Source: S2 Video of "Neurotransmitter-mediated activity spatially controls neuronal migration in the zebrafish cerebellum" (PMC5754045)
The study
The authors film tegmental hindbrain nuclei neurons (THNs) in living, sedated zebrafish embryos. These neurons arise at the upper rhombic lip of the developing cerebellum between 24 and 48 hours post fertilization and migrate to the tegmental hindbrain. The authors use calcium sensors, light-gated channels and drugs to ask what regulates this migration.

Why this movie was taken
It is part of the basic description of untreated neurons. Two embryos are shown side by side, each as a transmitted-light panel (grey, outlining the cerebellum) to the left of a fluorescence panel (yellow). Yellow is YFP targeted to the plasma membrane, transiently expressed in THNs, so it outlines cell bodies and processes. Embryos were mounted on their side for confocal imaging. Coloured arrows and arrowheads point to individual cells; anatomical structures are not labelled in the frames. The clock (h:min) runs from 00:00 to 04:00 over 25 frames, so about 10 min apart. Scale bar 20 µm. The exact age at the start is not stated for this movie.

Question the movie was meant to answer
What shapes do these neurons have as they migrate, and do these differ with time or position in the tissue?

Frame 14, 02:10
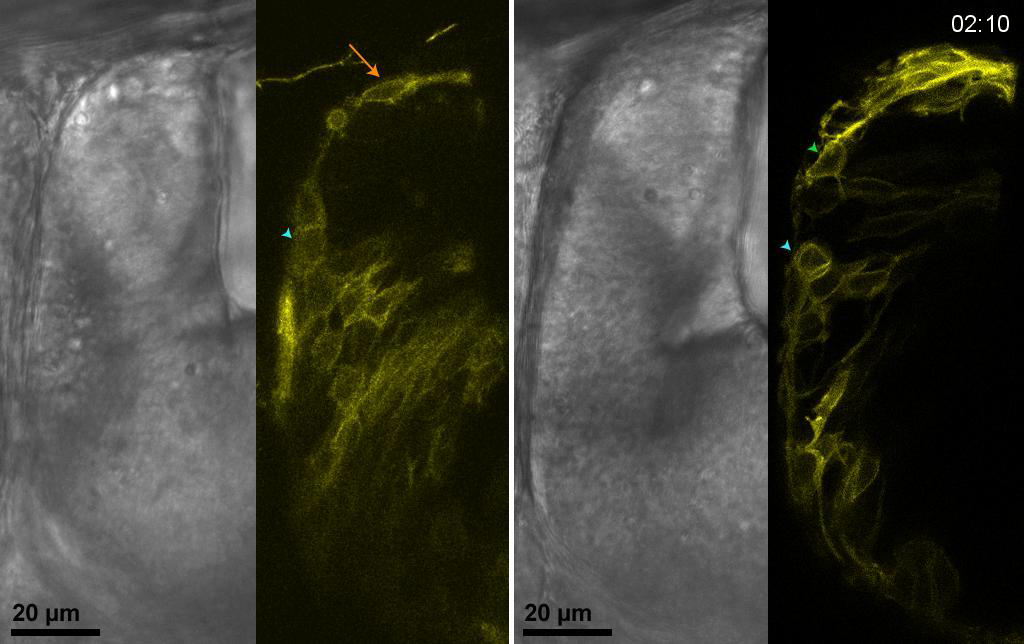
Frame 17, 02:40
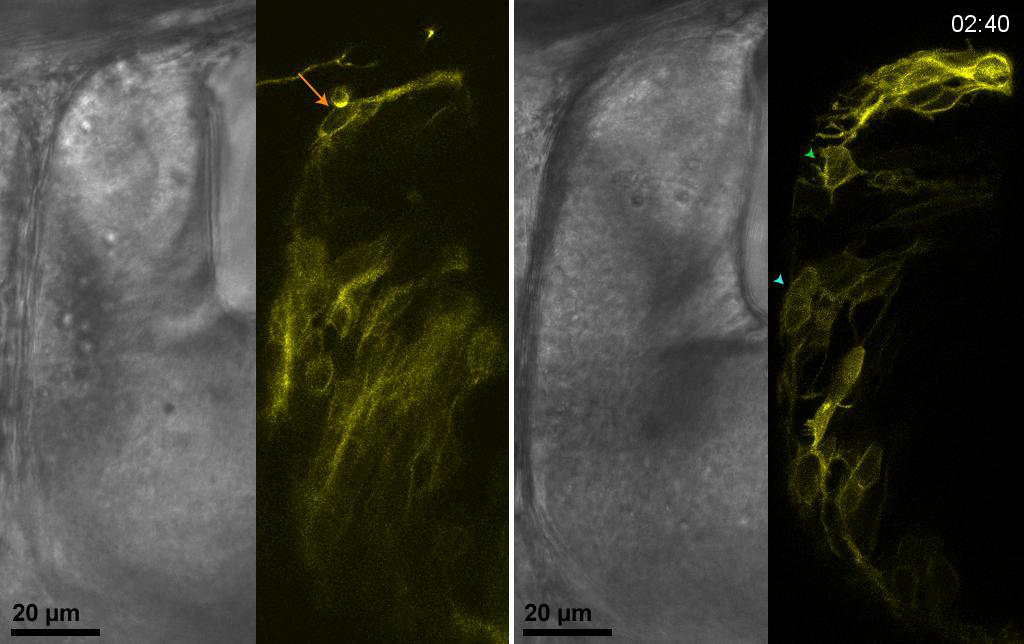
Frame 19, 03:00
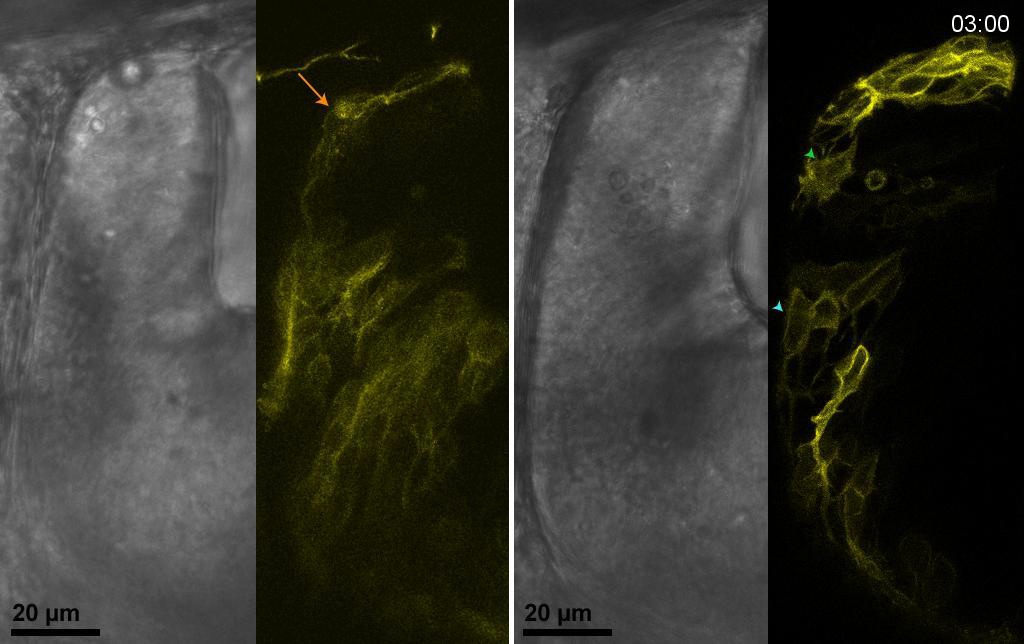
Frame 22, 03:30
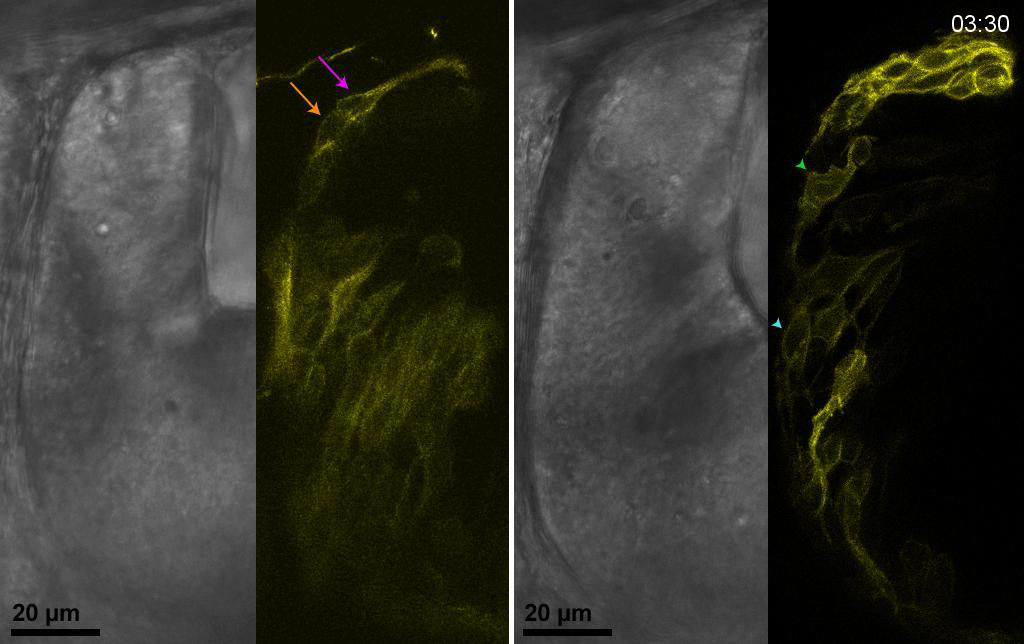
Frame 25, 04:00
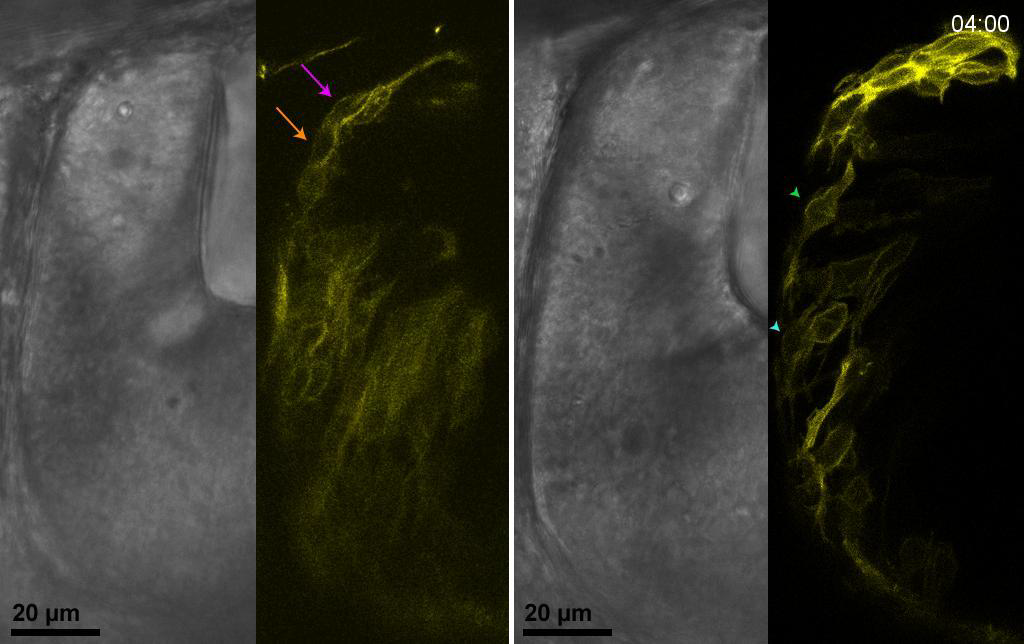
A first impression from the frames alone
A radially spanning labelled cell breaks into a row of spheres within about 10 minutes. Seen: an elongated profile at 02:30 is a chain of vesicle-like profiles at 02:40 and separate ring-like spheres at 02:50-03:00. Small round bodies appear at about the same depth in the transmitted-light panel around 02:50-03:10, which makes a purely fluorescent or focal effect less likely. Inference: an apoptotic or otherwise fragmenting cell, perhaps neuroepithelial or a neuron with a radial process. Beading of a process without death of the soma is also possible.

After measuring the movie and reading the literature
A labelled brain cell breaks up while filmed
In a film of migrating neurons in a fish embryo's brain, one labelled cell profile behind the migrating cells turns within about 10-20 minutes into a row of small round bodies, as a dying cell would, although no test of cell death was made.

No test of cell death exists in this movie: there is no nuclear label, death reporter or neighbouring z-plane. What follows rests on form, in one cell.

The film was made to show the shapes of migrating tegmental hindbrain neurons. Behind them, the second embryo has faint radial labelled cells. One profile breaks up (1 of 1 watched, in 1 of 2 embryos). At 02:30 it is filled and elongated; at 02:40 a chain of vesicles; at 02:50 three closed rings in a row; at 03:00 one bright ring about 3.6 um wide and two smaller ones. A ring search peaks on these spheres and finds little comparable in the interior before them.

Round bodies lie at the same positions in transmitted light: in frames 17-19, five of seven ring measurements, from about three bodies, are at the 3% level or better against random positions. In frames 20-24 none of four is, so over the event the count is five of 11. Tissue shift was 2 px or less. Two results weaken the case. The strip's signal rose at frame 16 before it fell, and the filled precursor is clear in only about one frame; a change of plane therefore contributes or remains possible. The part that fragments is also a short profile on another strand, not a cell shown to span the wall.

The best account is death with fragmentation of a labelled cell, probably apoptosis. Beading of a process, a plane change and incoming debris remain less likely rivals. Similar YFP rings occur in the first embryo, and round bodies are visible in both from the first frame, but no second break-up was watched. Two other movies, viewed at low resolution, showed none. Whether death is developmental, or due to plasmid expression, mounting or light, cannot be told.

The largest sphere ends about 7 um nearer the margin, after a first step the other way, and at 03:30 lies against the rear process of the arrowed neuron; at 03:50 it looks separate again. Contact is likely; uptake is not shown.

The paper's text does not discuss death in this tissue. Its Fig 1C and, apparently, the edge of Fig 1D include the spheres without comment. Handling of apoptotic bodies by neighbouring cells is established in zebrafish retina and early epithelium. What remains new is one unremarked instance in this place: real, but ordinary. A two-colour mosaic with annexin and full z-stacks each minute would test both death and uptake.

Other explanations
Focus or plane change: about 8%. For: one plane shown, z-steps typically 2.5 um, strip signal rises at frame 16. Against: closed rings appear in transmitted light too, with small lateral shift. The neighbouring z-planes that would decide are not published.
Beading of a process with a living soma: about 7%. For: no nucleus seen. Against: pieces of 2-4 um separate and move apart.
Debris of another dead cell entering the plane: about 5%. For: such bodies pre-exist in both embryos and the precursor is brief. Against: the chain arises where the profile was.
Cause of death (phototoxicity, plasmid over-expression, normal developmental death): cannot tell. Bodies at frame 1 show that some round bodies predate the film; they do not settle the cause.
Division: under 1%; three unequal pieces.

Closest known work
Nearest opened: PMC10820749 (matching passages): in zebrafish retina, annexin-marked dying cells are contacted, moved and fragmented by Mueller glia and passed to microglia. Same: round apoptotic bodies moving among radial cells. Differs: retina, from about 58 hpf, with a death reporter.
PMC13522565 (matching passages): epithelial clearance of whole and fragmented Bax-induced apoptotic cells in early zebrafish embryos. Differs: induced death, much younger stage.
Abstracts only: PMC4553390 and PMC9674339 (microglia engulf dying neurons in zebrafish); PMC6132429 (follow-up on the same neurons).
Left as new: only the place, one instance in the cerebellar region of the source movie, unremarked there. Recalled but not found or tested: neural crest cells and doublecortin-positive progenitors as phagocytes.

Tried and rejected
Blob counts in transmitted light over time were noisy with no usable trend; no claim on rising death. The first ring fit stopped part-way and was replaced by the six-sector ring search and the random-position comparison. Signal loss in the strip was dropped as main evidence, because the signal first rises and the sphere moves out of the strip. Engulfment by the neuron is unproven. The literature search for death at the zebrafish upper rhombic lip returned nothing direct; this is a limited search of open papers.

